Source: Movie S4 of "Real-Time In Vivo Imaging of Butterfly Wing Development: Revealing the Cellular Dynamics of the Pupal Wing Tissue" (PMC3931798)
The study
The authors lift the forewing of living blue pansy butterfly pupae (Junonia orithya) within 1 h after pupation, exposing the dorsal hindwing, and film the wing tissue as it develops inside the pupal case. The exposed wing is covered with transparent plastic wrap or cover glass and kept at about 27°C.

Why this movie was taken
It is the high-magnification bright-field view (400×, digital microscope) of one wing compartment, Sc+R1, in the basal part of the hindwing. No genetic change, dye or fluorescent marker is used; colour and brightness are simply how the tissue looks under polarized illumination, used to reduce reflections. Single panel, no printed clock or scale bar. The paper gives one image every 2 min, with 1 s of playback equal to about 1 h; many frames in this file are repeats. The exact start and end times are not stated.

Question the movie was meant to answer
How do the living wing tissue and its cells look over time, what changes, when, and does anything move?

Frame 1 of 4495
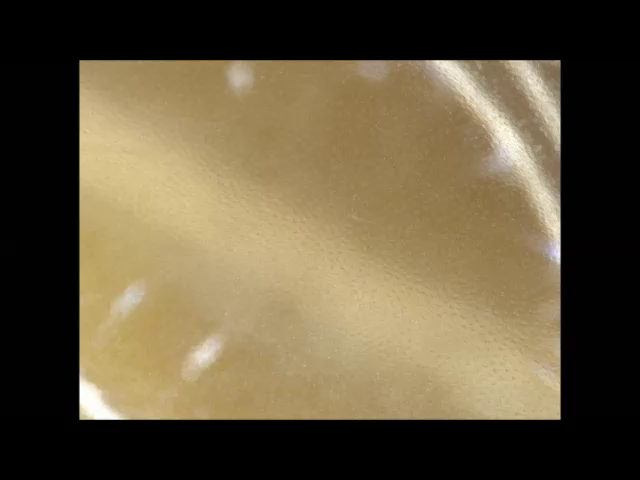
The hindwing of this young pupa is a flattened sac of two epithelial sheets, dorsal and ventral. Basal laminae line the sheets on their inner faces, and haemolymph, with its circulating haemocytes, fills the space between; veins carry tracheae that deliver oxygen. We look onto the dorsal sheet within one compartment, Sc+R1. From other work on Lepidoptera, scale precursors arise in this sheet in rough rows after pupation, enlarge and become polyploid, and their lineage produces a scale cell and its socket cell. The scale cell then extends an actin-supported process, secretes cuticle over it and finally makes pigment. The movie tests when such changes appear in living tissue, and whether cells or the whole wing move.

At present the wing is probably in an early, undifferentiated state. The epithelium is a smooth, pale, translucent sheet with no scales, colour pattern or dark pigment. Fine, closely spaced dimples show where light grazes the surface; they probably reflect cell-scale relief, but I cannot tell ordinary epithelial cells from scale precursors. The curved bright bands at one side may be tracheae, vein borders or folds, and glare from the covering makes that uncertain. One frame cannot show haemolymph flow or contraction.

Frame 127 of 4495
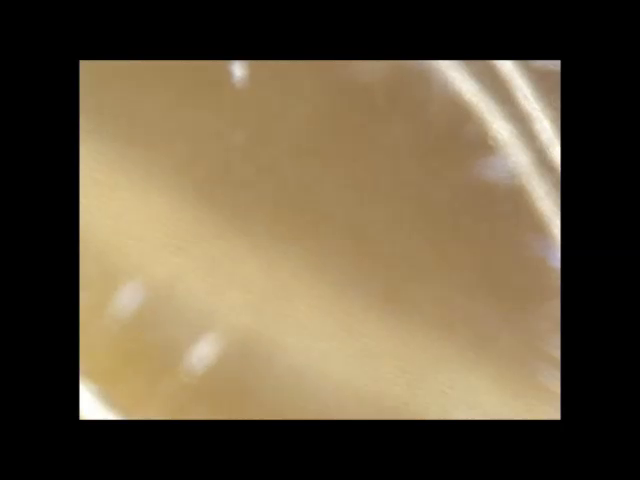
The wing surface is probably changing its height or curvature, with no visible sign yet of scale differentiation. The broad lit slope across the compartment shifts steadily away from the paired curved bands while the glare spots nearby stay almost in place, so the tissue itself has probably tilted or bulged rather than the camera having drifted. The bands also move: both first shift slightly into the compartment, then the inner one moves back toward its partner, so their spacing falls by about a fifth. Haemolymph pressure between the two epithelial sheets, or settling after the forewing was lifted, could do this; neither is visible here.

The fine dimples fade over the first half of the interval, leaving only faint streaks. The surface may be flattening as cells rearrange or the thin pupal cuticle smooths, but movement out of focus would look the same, so I cannot take this as loss of cell relief. The dimples could also lie in that cuticle rather than the epithelium, a possibility my first note left out. No scale rows or pigment have appeared, and slight overall colour shifts come and go with the lighting.

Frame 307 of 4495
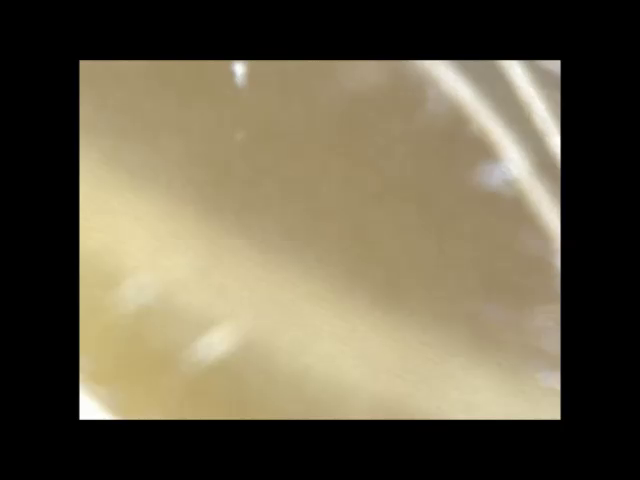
The wing surface is still slowly reshaping, with no visible scale differentiation. The lit slope creeps a little further from the paired bands, while the inner band shifts into the compartment along its upper stretch and straightens, so the gap between the two widens there. The highlight at the compartment's upper margin stays put, so drift of the whole view is unlikely. The bands change gradually and unequally, which suggests local bending of a ridge or fold, perhaps along a vein. Haemolymph pressure, epithelial tension or settling under the covering could drive this. Sliding reflections on a tilting surface would look similar.

The lower highlights smear and one fades, so they probably reflect the changing surface and are weaker fixed references than I assumed earlier.

The sheet also looks paler and less amber, but unevenly, so lighting may explain it. Cells are probably still preparing for scale growth, but no scale rows, pigment or haemocyte flow can be resolved.

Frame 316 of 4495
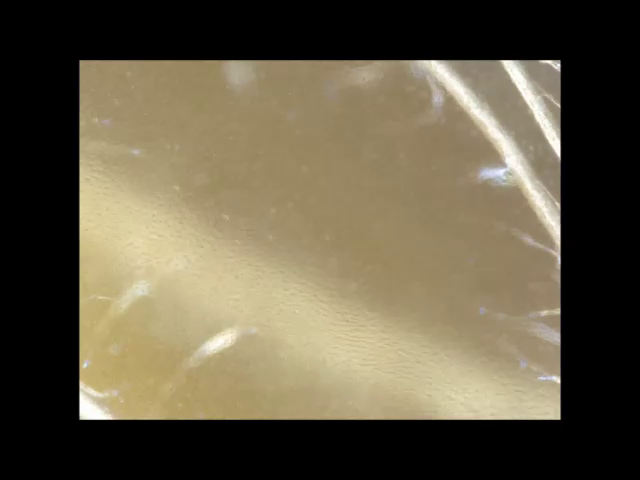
The tissue itself probably changed little here. In a single step, within nine frames at most, the whole view snaps from blurred to sharp while the main structures stay in place, which is refocusing rather than development.

The sharper view shows that the paired bands are most likely tracheae. They have rough, bright walls and thin side branches, as expected of air-filled tubes that scatter light strongly. The pale patches beside them and across the compartment resolve into tapering threads and tufts, probably finer tracheal branches or tracheole bundles passing in and out of the focal plane. They would carry oxygen to the epithelium, whose demand should rise as scale cells grow. They need not be new, since blur had hidden them.

The fine dimples are also back, as short, aligned marks on the lit slope, so their earlier fading was defocus, not flattening. The band shift and widening I read as bending may also partly reflect defocus. No scale rows or pigment are recognizable.

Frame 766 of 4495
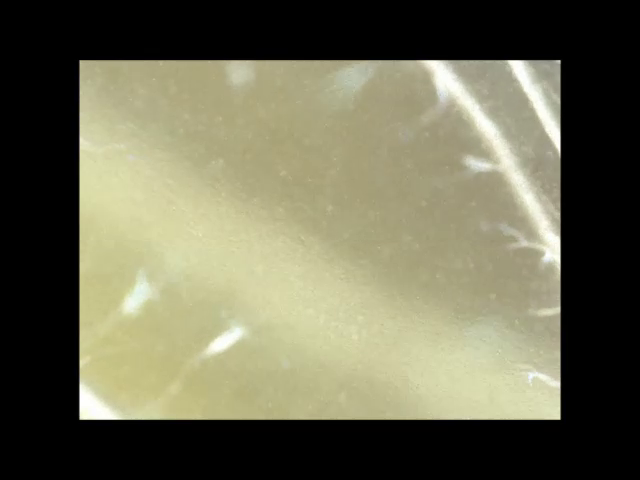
The wing tissue is still reshaping. Tracheae on opposite sides of the compartment shift gradually inward: the lower stretch of the inner trachea and its side branches move away from the outer one, and the branches and trunk across the lit slope edge toward them. Epithelial contraction, haemolymph pressure or relaxing tracheae could cause this. The gap between the paired tracheae widens with both well resolved, so my earlier widening was probably not only defocus.

The side branches now join the trunk and end in forks, which strengthens their identity as tracheal branches. Their tips sharpen and blur unevenly, so they are probably tilting through focus, and growth is not shown.

The fine aligned marks fade while many tracheal branches stay sharp. The marks and tracheae may lie at different depths, perhaps separating as the epithelium withdraws from the pupal cuticle; a focal shift is equally possible. The steady paling from amber could reflect tissue or haemolymph changes, or lighting. The scattered pale specks cannot be assigned to cells, and no scale rows or pigment appear.

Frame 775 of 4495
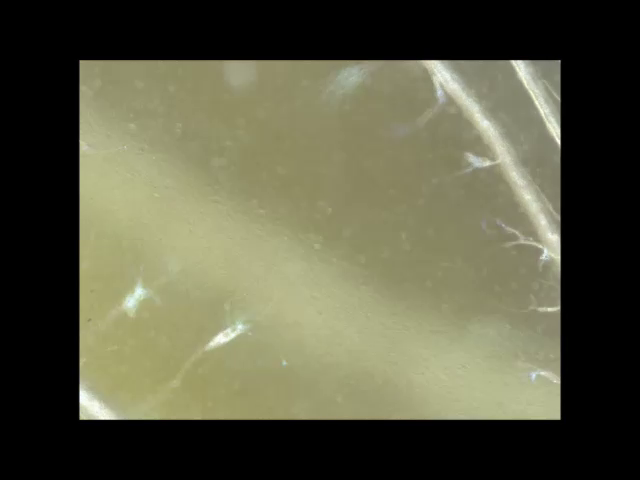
The wing tissue probably did little over these few frames. The whole view darkens and sharpens almost at once while the tracheal trunks stay in place, so this is another change of focus and exposure.

The new focus supports reading the bright bodies as parts of the air supply. The two on the lit side resolve from smooth blobs into grainy, tapered tufts on thin stalks, with fine threads leaving their tips. They are probably bundles of tracheoles, the finest air tubes, fraying out toward the epithelium they supply. The forks opposite also sharpen into slender twigs, but nothing shows that they grew. The outer trachea now shows parallel bright edges, either its two walls or a finer tube alongside.

The fine aligned marks partly return on the slope, so their recent fading was probably focal and is weak evidence that the epithelium withdrew from the cuticle. The sudden darkening also makes the earlier paling unreliable as a tissue change. No scale rows or pigment are recognizable.

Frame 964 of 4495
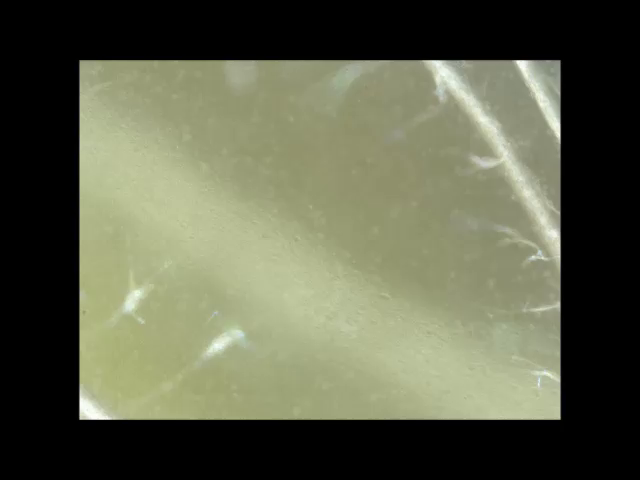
The finest air tubes are probably moving within the wing, and the whole wing now gives brief twitches. At least twice the paired tracheae jerk a short way into the compartment and spring back within about 16 frames; otherwise they hold almost still. In this and other butterflies the pupal wing tissue makes slow, low-frequency contractions (PMC6237780), and these are probably early, weak ones.

Between twitches, one side twig of the inner trachea curls into a hook, stays bent for most of the interval, then straightens and reaches farther into the compartment. On the opposite side, the arms of both tracheole tufts change angle and spread repeatedly. Defocus can hide or blur a thread, but it would not easily bend one twig beside a steady trunk. The flexible tips may be swaying in haemolymph shifted by the contractions, tugged by the epithelium they supply, or actively remodelled by tracheole cells.

Net growth is not established. The straightened twig could be uncurling or only newly in focus, and the middle branch loses its long thread while the forked branch's tip lengthens into a faint smear. Focus is still drifting, since the outer trachea's double edge blurs into one band. The aligned surface marks persist, and no scale rows or pigment are recognizable.

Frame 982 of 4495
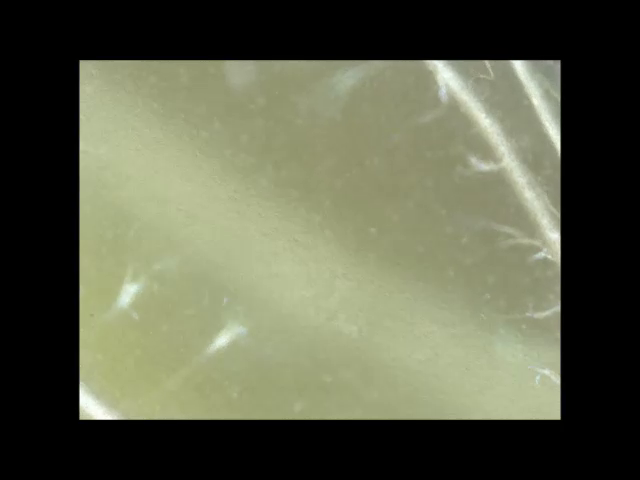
The finest air tubes keep moving while the inner trachea they hang from stays nearly still. Its upper side twig opens from a smooth hook into a small, several-pronged fork, and a straight branch farther along bends at its tip. On the lit side, the small isolated thread above the second tuft drifts steadily away from that tuft, which itself loses its bent cap. The tips do not all move alike, so simple drift of the whole view is unlikely. Flexible tracheoles may be spreading, pulled by epithelial cells or displaced by haemolymph, but passive swaying fits too.

A thin, kinked thread also becomes visible between the paired tracheae and looks longer as the interval proceeds. It could be a tracheole extending or uncoiling, or simply one coming into focus, since neighbouring threads blur.

The lit slope creeps back toward the inner trachea, so the surface tilt is reversible rather than one-way. No scale rows or pigment are recognizable.

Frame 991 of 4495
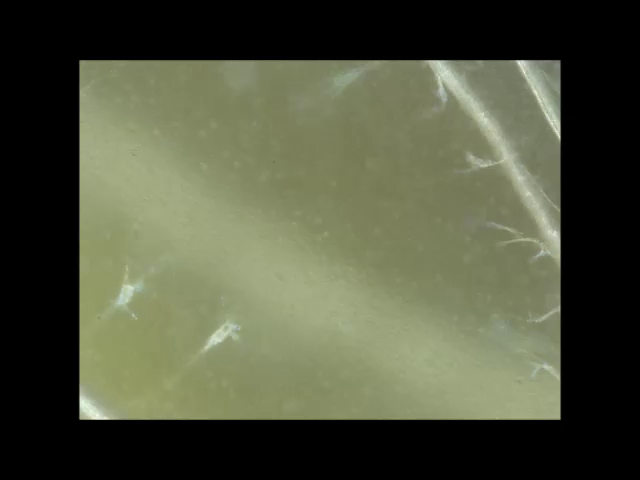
The air tubes probably changed little here. The whole view darkens and sharpens abruptly while the inner trachea and its branch points stay in place, so most of the new detail comes from refocusing and exposure.

The sharper focus shows how the fine air supply is built. The inner trachea's upper twig is a thin stalk that splits into several arms, and one arm fades as it leaves the focal plane. The tufts on the lit side open into lacy, star-like heads with separate threads, as expected where a narrow tube divides into tracheoles. Such branching would spread oxygen delivery over many epithelial cells, though their contacts cannot be seen.

The kinked thread between the paired tracheae is lost from view, so its apparent lengthening was probably focal rather than growth. Likewise, the twig I described as opening into a fork may have been forked already. The surface marks soften as the tracheoles sharpen, consistent with different depths. No scale rows or pigment are recognizable.

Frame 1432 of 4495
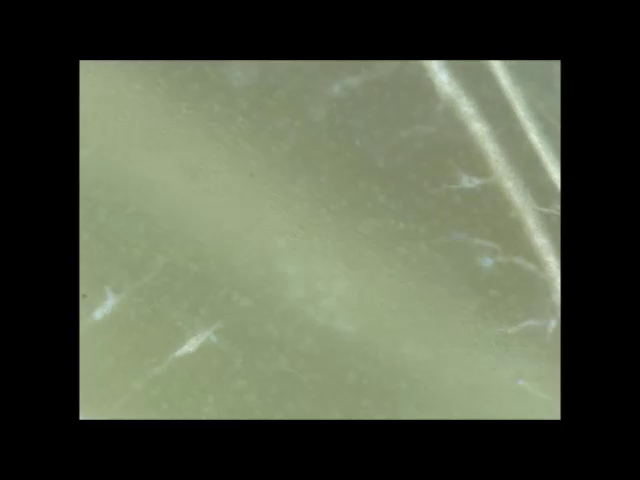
The wing is now contracting in brief, repeated pulses. At least seven times the tracheae jerk inward and are back within about 16 frames, and the last and largest pulse is under way as the interval ends. The whole view is then displaced by about the width of the inner trachea, and the paired tracheae stand about a fifth closer. Between pulses their spacing is unchanged, so the tissue is squeezed transiently rather than remodelled. Such slow contractions of the whole wing tissue are known in butterflies (PMC6237780), but whether the epithelium itself, haemolymph pressure or body movement drives these is not shown.

The tracheoles are thrown about by this motion and also rearrange. The thread between the tracheae swings from lying along the inner one to crossing the gap, bending into a hook on the way. It was still faintly visible when I called it lost, so it is probably one persistent, mobile tracheole. Both tufts narrow from star-like heads to spindles as their arms fold in or leave focus.

Scattered pale specks become more evident and change places between nearby frames while the tracheae beside them are steady. They are therefore probably haemocytes moving beneath the epithelium, as reported in a related butterfly's pupal wing (PMC8320941). Dark dots briefly pepper the inner trachea. No scale rows or pigment are recognizable.

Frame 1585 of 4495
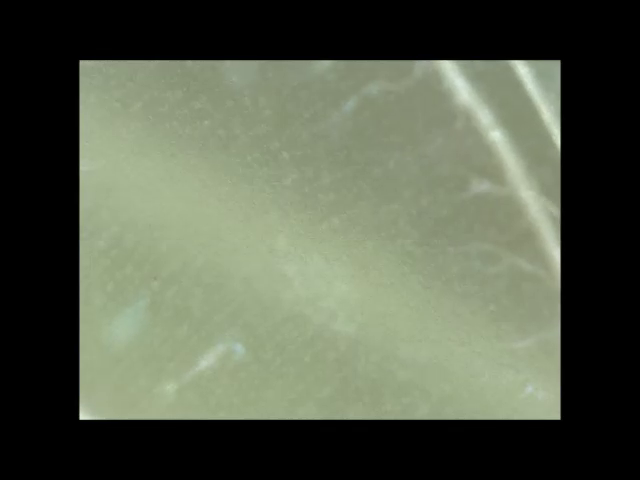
The wing springs back from the contraction under way at the end of the last interval, then contracts again. Within about eight frames the tracheae and both tufts return outward together and the paired tracheae regain their spacing, so this early common shift is recoil rather than drift. At least three more pulses follow at intervals of about 30 to 70 frames, most of them displacing the tissue farther than the earlier ones. Such elastic return suggests that the sheet stays anchored while something pulls or presses on it repeatedly.

The tracheole ends keep rearranging. The second tuft's far end bends into a hook, and the thread between the tracheae swings back from crossing the gap to a slant beside the inner one, which favours reversible swaying or tugging over steady growth. The inner trachea's two lower twigs now appear to join in one stem; their bright tips fade late, probably through defocus.

The air supply sinks out of focus as the cell layer comes into better view, and pale specks become denser and fairly evenly spaced. They probably lie nearer the surface than the tracheoles and could be epithelial nuclei or early scale precursors, perhaps mixed with haemocytes still moving below. They form no clear rows, and no scales or pigment appear.

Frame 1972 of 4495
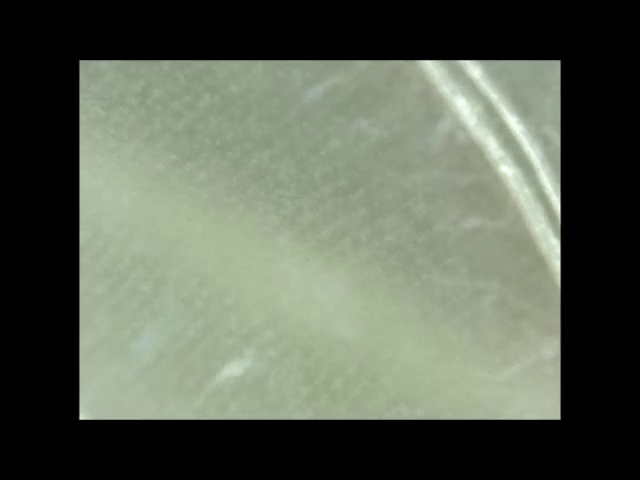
The epithelium now shows signs of the row pattern expected of scale precursors. The pale specks crowd the compartment and, mainly in the second half of the interval, line up in faint parallel rows running obliquely across it, roughly perpendicular to the tracheae. In other Lepidoptera, scale precursors form rows across the wing in this way, so these specks are probably enlarging precursors or their nuclei. Better focus on the cell layer may also expose rows that already existed, perhaps including the aligned marks I noted earlier. No scale outgrowth or pigment is visible.

The contractions continue, and some now leave the tissue changed. At first the inner trachea creeps into the compartment and the gap between the paired tracheae widens by about a quarter. Then, from the large contraction near frame 1857, the outer trachea moves in by steps, each at one of the inward jerks, and fails to return fully. The gap roughly halves over three such pulses. The contractions may thus ratchet the wing into a new shape; sliding of the two epithelial sheets past each other or tilting of the veins could contribute. The second tuft bends into a chevron and then compacts into a spindle, so its tracheoles are still mobile, although defocus may hide some arms.

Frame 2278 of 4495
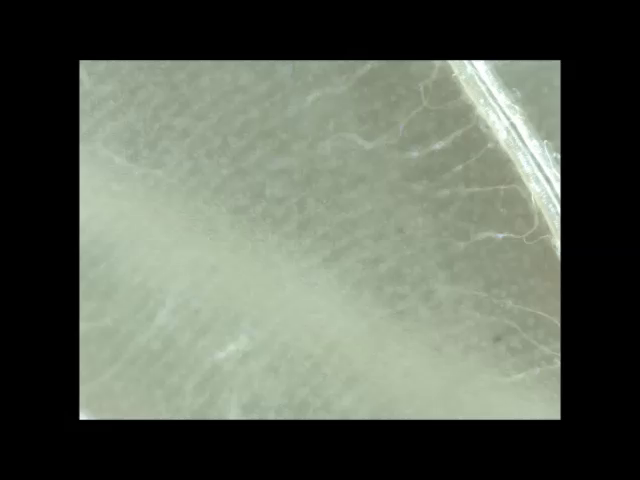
The epithelium's row pattern strengthens, supporting the idea that its pale specks belong to ordered scale precursors. Over the first half, the oblique rows become clearer on both sides of the lit slope. After a refocus near the middle, they look coarser and patchier, with larger rounded pale spots. Precursor enlargement could contribute, but a deeper focal plane could do the same, so growth is not established. No scale outgrowth is recognizable.

The wing still contracts, now about once every 50 frames, with each jerk moving the tracheae inward by about half a trachea's width or more before they return. The first pulse again brings the outer trachea closer, and within about 80 frames only a narrow dark gap is left, which then persists. From there the pair drifts slowly outward together, between and despite the inward jerks. After the refocus the inner trachea's twigs resolve as looped, kinked branches where blurred ones already lay, so they are not new. Their bends may provide slack for a tissue that is repeatedly pulled and released. Fine threads also fringe the outer trachea, probably tracheoles.

A small dark spot becomes distinct near the lower twigs, but one isolated spot cannot be called scale pigment.

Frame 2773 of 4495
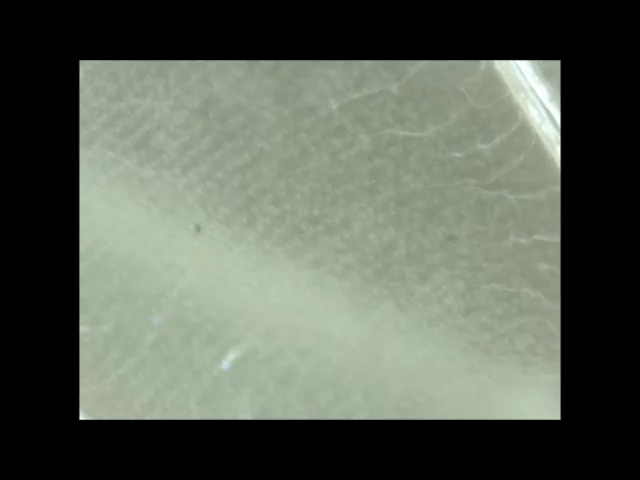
The wing tissue keeps contracting and, over the same period, slides steadily outward. About every 50 frames it jerks inward by roughly the width of the inner trachea and is back within about 16 frames, ten times or so in the interval. Across these pulses the paired tracheae move outward together, mostly before the last frames, while the spindle-shaped tracheole tuft on the lit side moves much less, so this is not simple view drift. In other butterflies such contractions accompany expansion of the wing epithelium (PMC6237780), which would fit a sheet that stretches between pulses, but no area can be measured here.

The inner trachea's twigs seem to take up slack. One first zigzags, then straightens and becomes visibly longer as its base is carried away from its tip, and the looped lower twig opens out. Better focus could reveal extra length, and tracheole growth is not shown.

The epithelium's rows first look like coarse stripes, then resolve into finer, closely packed pale specks, and look more granular at the end. Precursor cells or their nuclei may be becoming more distinct, but the coarse look I noted earlier was probably partly focal, since it has not persisted.

Small dark spots come and go; one appears beside the slope and persists, while the earlier one fades. They could be haemocytes, surface material or local damage, but they do not look like organised scale pigment. No scale outgrowth is recognizable.

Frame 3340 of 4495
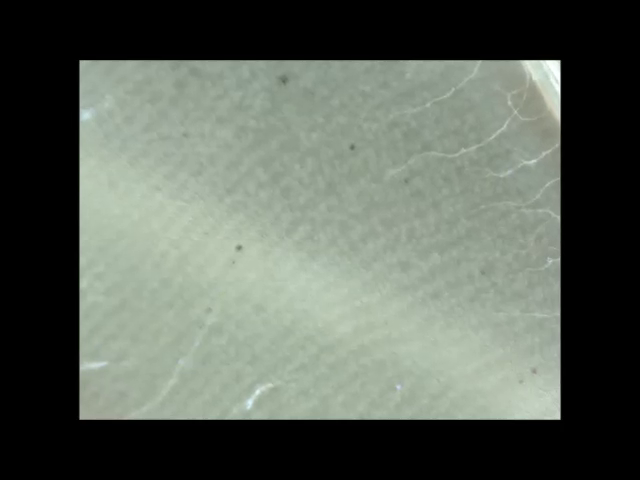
The wing keeps contracting about every 50 frames, each pulse displacing the whole view by nearly the width of the inner trachea before it returns. Early in the interval the tissue also slides slowly, mostly along the line of the tracheae and slightly outward, then comes to rest. The inner trachea, its twigs, the spindle-shaped tuft and the dark spots travel largely together, so wing or view drift explains this slide better than local deformation.

The inner trachea's longest twig later reaches farther into the compartment while its base barely moves, so slack taken up by a shifting base cannot explain it. It may be uncurling or growing, but a neighbouring twig shows no clear lengthening, and sharper focus may have exposed a faint tip that already existed.

Several more dark spots appear, softening and sharpening with focus while keeping their spacing through the contractions. They are therefore probably fixed to the tissue, which weakens my suggestion of haemocytes if these were circulating. Melanisation at small injuries is possible.

The epithelium's rows persist, and their fine specks give way to coarser, rounder patches. Scale precursors may be enlarging, but defocus produced this look before. No scale outgrowth or organised pigment is recognizable.

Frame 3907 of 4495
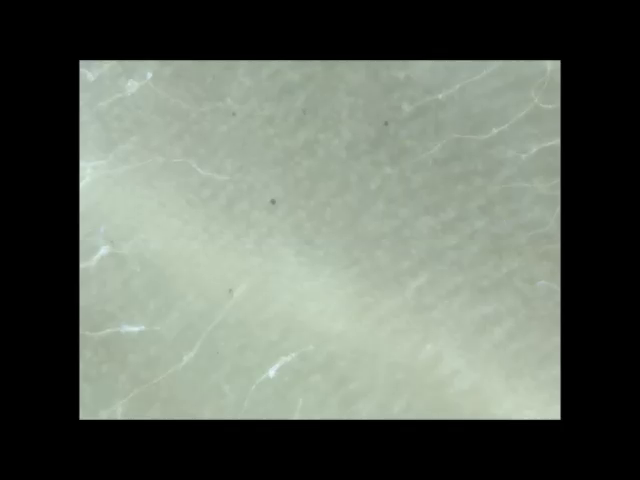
The wing tissue is still contracting about every 50 frames, and its resting position wanders. It slides outward early, carrying the inner trachea out of view, then slips slightly back. Later it moves mainly along the line of the tracheae, so branches and tufts from the opposite side shift inward or enter the field, which need not mean growth. In several pulses the view is smeared for a moment and then sharp again, so some of the blurring here is movement.

The later movement is unequal: the large dark spot on the slope travels farther than the spindle-shaped tuft, and its distance to a neighbouring spot shrinks by about a tenth. The spots therefore do not keep their spacing, as I said earlier. They may lie in a deforming sheet, or in layers that slide past one another; the contractions, epithelial tension or haemolymph pressure could drive this.

The epithelium's oblique rows sharpen into coarse stripes midway, then soften into larger pale patches. Enlarging scale precursors could contribute, but the reversal favours focus. The long tracheole on the lit side ends up passing a spot it had only reached, through growth, relative sliding or better focus. No scale outgrowth or organised pigment is recognizable.

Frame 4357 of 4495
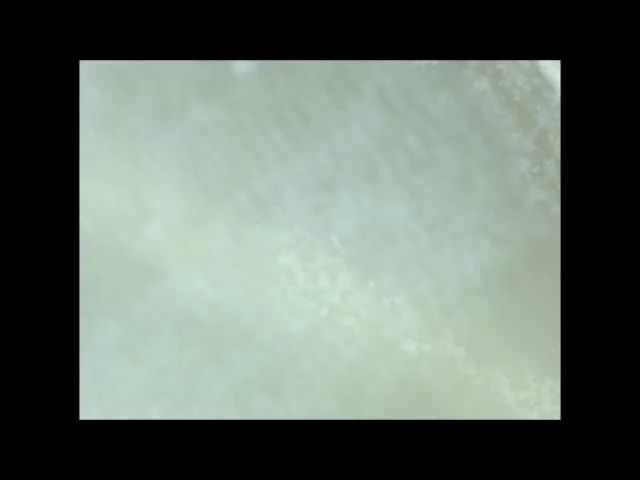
The epithelium's scale-precursor rows may be entering outgrowth. Over the second half of the interval the sheet turns milky and its oblique rows become coarse, pale ridges while tracheal branches are still sharp, so defocus alone is a weaker explanation. Elongating scale cells would scatter light this way, although lighting may contribute, and individual scales cannot be resolved. In other butterflies, whitening of the wing at this stage is attributed to scale growth (PMC6237780).

The contractions are now the largest yet and come about every 40 frames. The resting tissue reverses and slides back into the compartment, returning the inner trachea and its looped twig, the same loop seen beside it earlier, to view. The large dark spot moves about twice as far as its neighbour, so their gap widens by roughly 40% before it leaves the field. Layers sliding past one another, or a spot that moves by itself, would explain this better than a uniform shift.

Late on, the tracheae vanish in one step while steeper streaks and pale flakes replace the oblique rows. So sudden and complete a change is refocusing to a shallower plane, not tissue turning opaque. The brownish patch beside the inner trachea becomes a granular band at this plane and swings inward with the contractions. It probably belongs to the vein or the space along it rather than to pigmented scales.

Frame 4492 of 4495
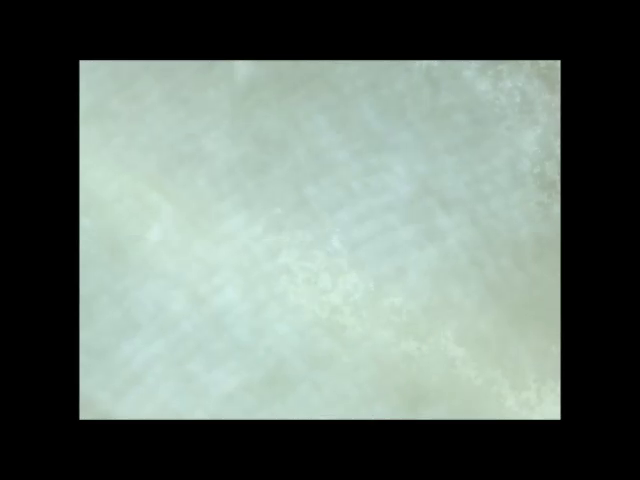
The wing is still contracting. About every 40 frames the brownish band beside the inner trachea swings into the compartment and back, and the pale streaked tissue jerks with it. The inner trachea itself reappears less with each swing, because the pulses are weakening or the resting tissue is shifting outward. In related butterflies these contractions stop before the long white stage that precedes pigment (PMC6237780), so this wing is probably still in the stage of row formation and early scale growth.

The surface grows paler and more milky, which fits light scattering by growing, unpigmented scales, although individual scales cannot be made out. Broad pale streaks strengthen gradually on both sides of the slope, running across the steeper ones seen before, and the tracheae stay out of focus. Aligned scales could make these streaks, but so could wrinkling or loosening of the overlying pupal cuticle, or fogging under the covering.

The flakes along the slope change in contrast but hold their positions while the tissue beneath them jerks. They therefore lie in a fixed layer above it, probably the pupal cuticle or the covering, and are not scale tips. The brownish band fades partly because it swings out of view and whitish flakes spread over its place, so it gives no evidence of scale pigment. No organised scale pigment appears.

